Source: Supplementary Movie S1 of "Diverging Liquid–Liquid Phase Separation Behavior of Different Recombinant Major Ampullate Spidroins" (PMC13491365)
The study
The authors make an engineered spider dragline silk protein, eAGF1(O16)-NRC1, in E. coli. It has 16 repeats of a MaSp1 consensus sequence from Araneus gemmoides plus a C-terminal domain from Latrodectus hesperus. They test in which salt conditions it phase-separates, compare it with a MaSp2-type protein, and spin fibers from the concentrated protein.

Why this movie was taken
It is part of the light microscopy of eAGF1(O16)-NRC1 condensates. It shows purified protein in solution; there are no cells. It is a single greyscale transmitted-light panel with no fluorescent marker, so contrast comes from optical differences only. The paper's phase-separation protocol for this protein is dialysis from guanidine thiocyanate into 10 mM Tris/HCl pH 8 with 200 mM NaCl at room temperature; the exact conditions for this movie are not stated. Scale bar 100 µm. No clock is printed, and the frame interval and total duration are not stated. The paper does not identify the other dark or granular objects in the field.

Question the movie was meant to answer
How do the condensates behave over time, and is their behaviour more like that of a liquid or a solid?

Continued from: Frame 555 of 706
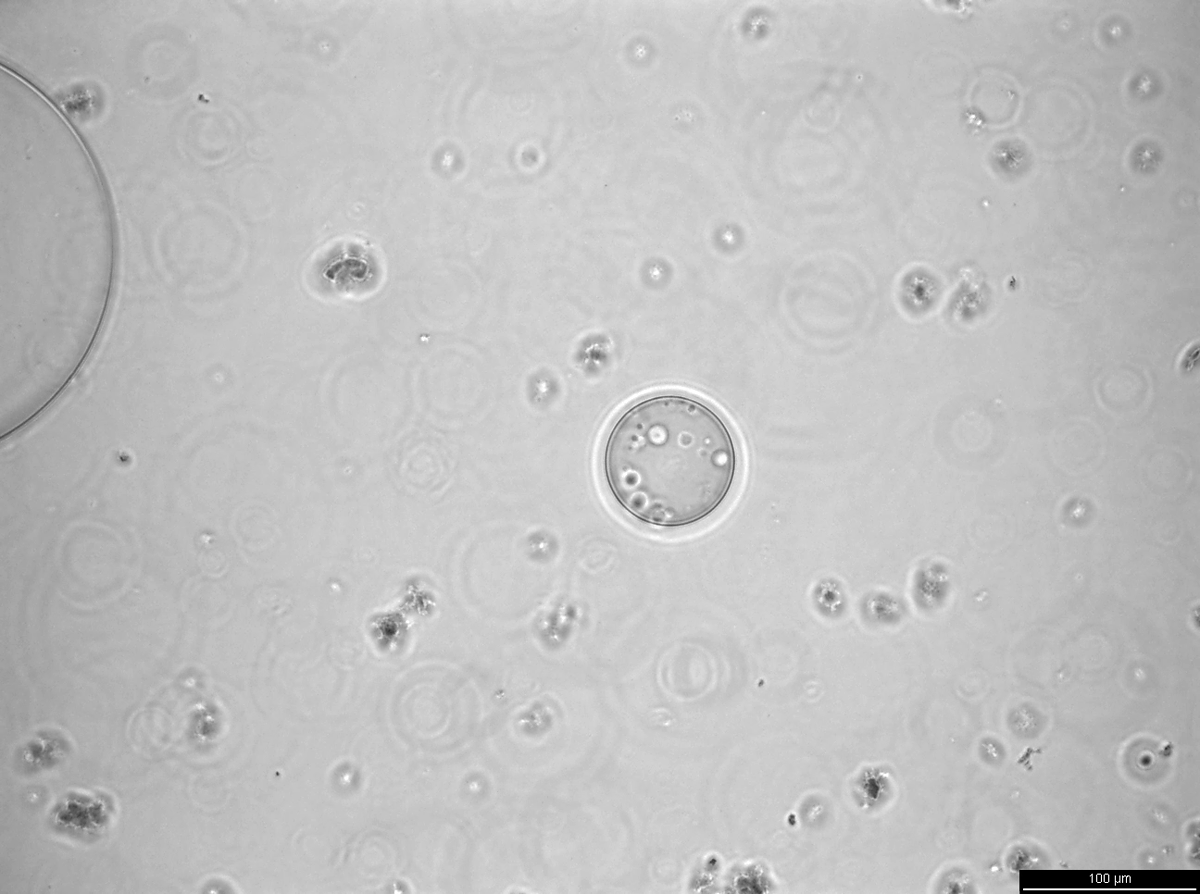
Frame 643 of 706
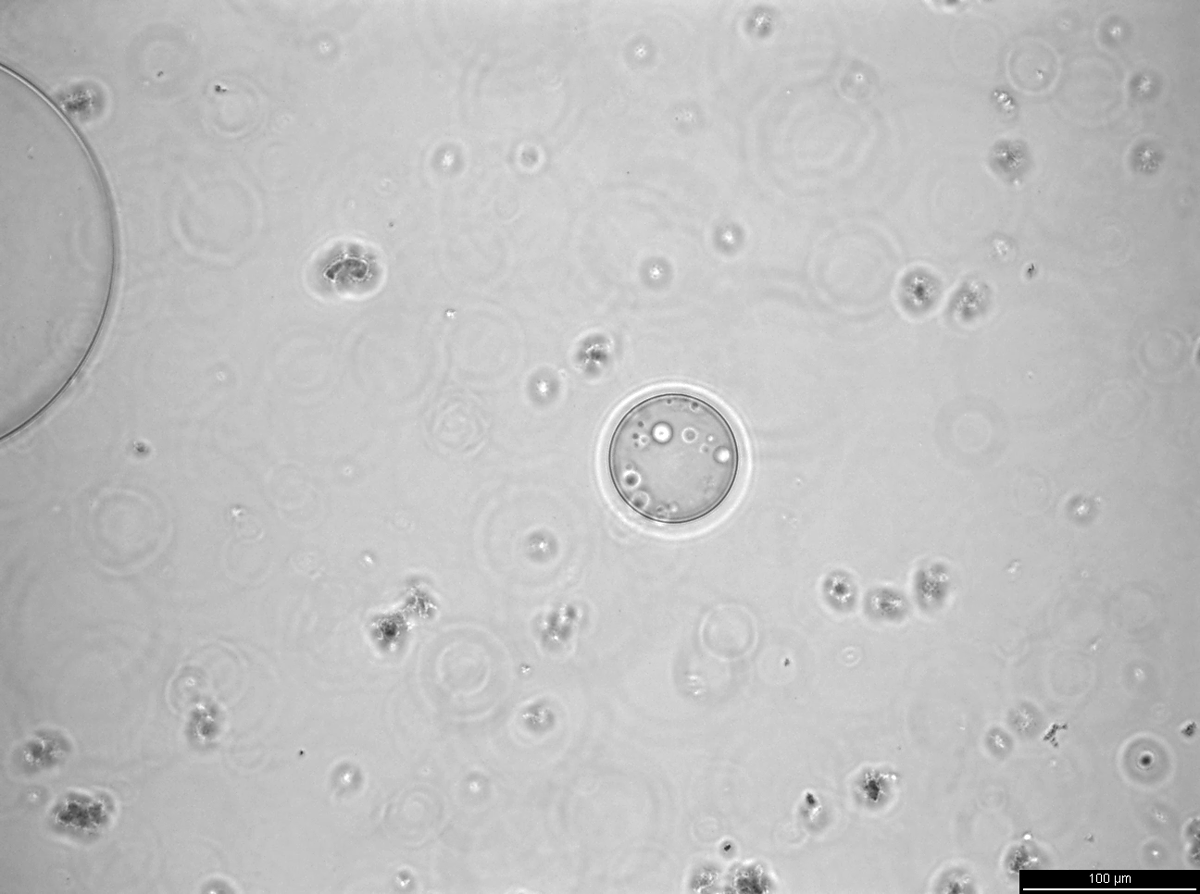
The merged condensate stays at its resting shape while the dilute phase carries it along. It remains a smooth circle about 75 µm across and advances only about 2–3 µm over these 88 frames. Freely suspended particles travel about 11–25 µm, and one neighbouring clump about 7 µm. The large smooth-edged body moves only about half a micrometre. Such slow drift is expected for a droplet whose drag is largely balanced by friction or slow fluid near a surface.

The inclusions still move unequally. The upper ones keep pace with the outline, whereas the lower-left ones barely move in the field, so they end up closer to the trailing rim. One of these fades and the large upper inclusion brightens, as if their depths were changing. This supports slow rolling or shear-driven circulation, with the lagging inclusions probably nearest the surface, though a small focus change could contribute. The inclusions have not visibly merged, so protein-rich phase still separates them even though it flowed readily during fusion.

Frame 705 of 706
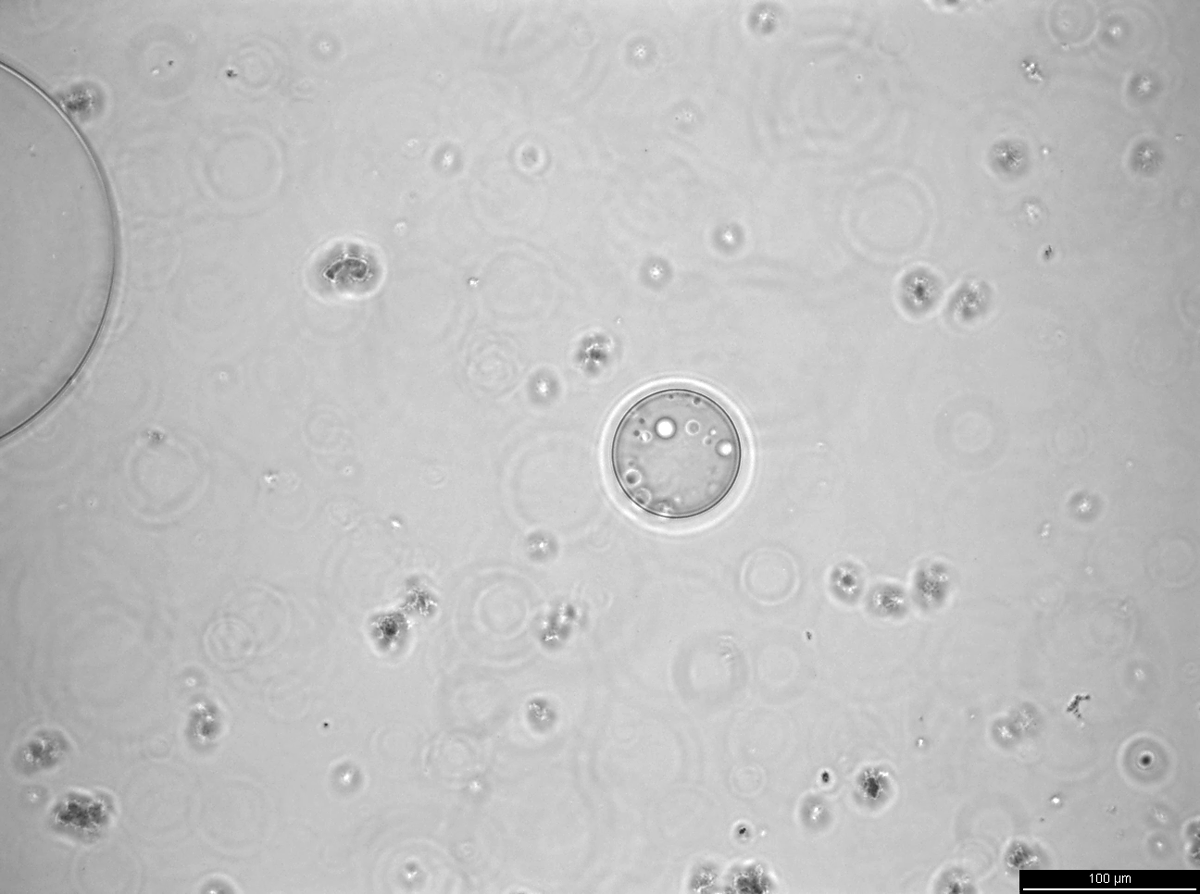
The protein-rich phase rests as one stable droplet, still circular at about 75 µm, with interfacial tension left with nothing to reshape. It shows no sign of breaking up or wetting the surface, and its diameter changes by less than 1% since it became round. The dilute phase carries it about 3 µm while free particles travel about 14–22 µm and many clumps stay fixed, so it remains loosely held near a surface.

Upper and right-hand inclusions advance about 3–5 µm, but the lower-left one only about 1 µm, and that one fades from a bright spot to a hollow ring. This repeats the earlier pattern and supports slow rolling or weak internal circulation, which these views cannot separate. No inclusions visibly merge.

Across the movie, slow approach to contact, rapid neck growth and full relaxation to a sphere of conserved volume show liquid-like condensates. Viscosity and short-lived elasticity remain unmeasured, and later hardening is untested. A phase that can flow and fuse is plausible as a spinning precursor, but these frames show no conversion to fiber.

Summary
Engineered MaSp1-type silk protein forms protein-rich condensates, probably held together by many weak contacts between repeats, within a flowing dilute solution. From frame 1, two condensates about 52 and 66 µm across lie side by side as separate circles about 5 µm apart. The gap closes gradually, to about 3 µm by frame 105, 1 µm by frame 201 and apparent contact by about frame 285, probably through weak, changing flow acting on loosely held bodies. Inclusions meanwhile slip slowly relative to the outlines, up to about 8 µm in the larger droplet, as in rolling or weak circulation.

At about frames 313–317 they join, and the neck is about 25 µm wide by frame 321. Interfacial tension then drives protein-rich phase into the neck, which widens to about 46 µm by frame 337. The waist disappears by frame 381, and the length-to-width ratio falls to about 1.04 by frame 431 and nearly 1 by frame 493. The resulting sphere, about 75 µm across, matches the combined starting volume within measurement error. It drifts slowly with the flow through frame 705, keeping its shape and its separate inclusions. Real times are unknown.

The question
The condensates behave like liquids on the movie's time scale, and the movie answers this clearly for the pair in view. Neck formation (frames 313–321), neck widening and shortening (321–337), loss of the waist (337–381) and near-complete rounding (381–493) show material flowing under interfacial tension until no elongation remains. Stiff solids would be expected to stick and keep their shapes. The stable sphere through frame 705 fits this end point, but roundness alone would not prove fluidity.

The answer is partial on mechanics: without a frame interval, viscosity cannot be estimated, short-lived elasticity could be hidden, and later hardening is untested. Only one fusion was followed.

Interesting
1. The approach was slow and the fusion quick: the last micrometre of gap took about 80 frames to close and the outlines then touched for about 30, but a 25 µm neck formed within about 8. I am confident of the sequence. The wait in contact could reflect drainage of a thin film, charge repulsion, a protein skin or simply a small depth offset. In oil droplets, adding salt to suppress surface charge shortens coalescence [PMC11140758]. Pushing pairs together with micropipettes at different salt concentrations, with confocal imaging, would test this here.

2. Inclusions survived fusion unmerged. One flattened near the neck and then rounded, suggesting fluid pockets of dilute phase (moderately sure). Viscous surroundings or slow drainage could preserve them, and in a spinning dope they might leave voids. Labelled protein, a soluble dye and confocal imaging would identify them.

3. Late rounding fits roughly one exponential, with a decay constant near 30 frames if frames are evenly spaced (tentative). This suggests a simple viscous balance with interfacial tension, but in other condensates viscoelasticity made fusion times depart from that prediction [PMC8514506]. Timed fusions of different sizes would test whether relaxation time scales with diameter; independent microrheology and aged samples would test elasticity and hardening.

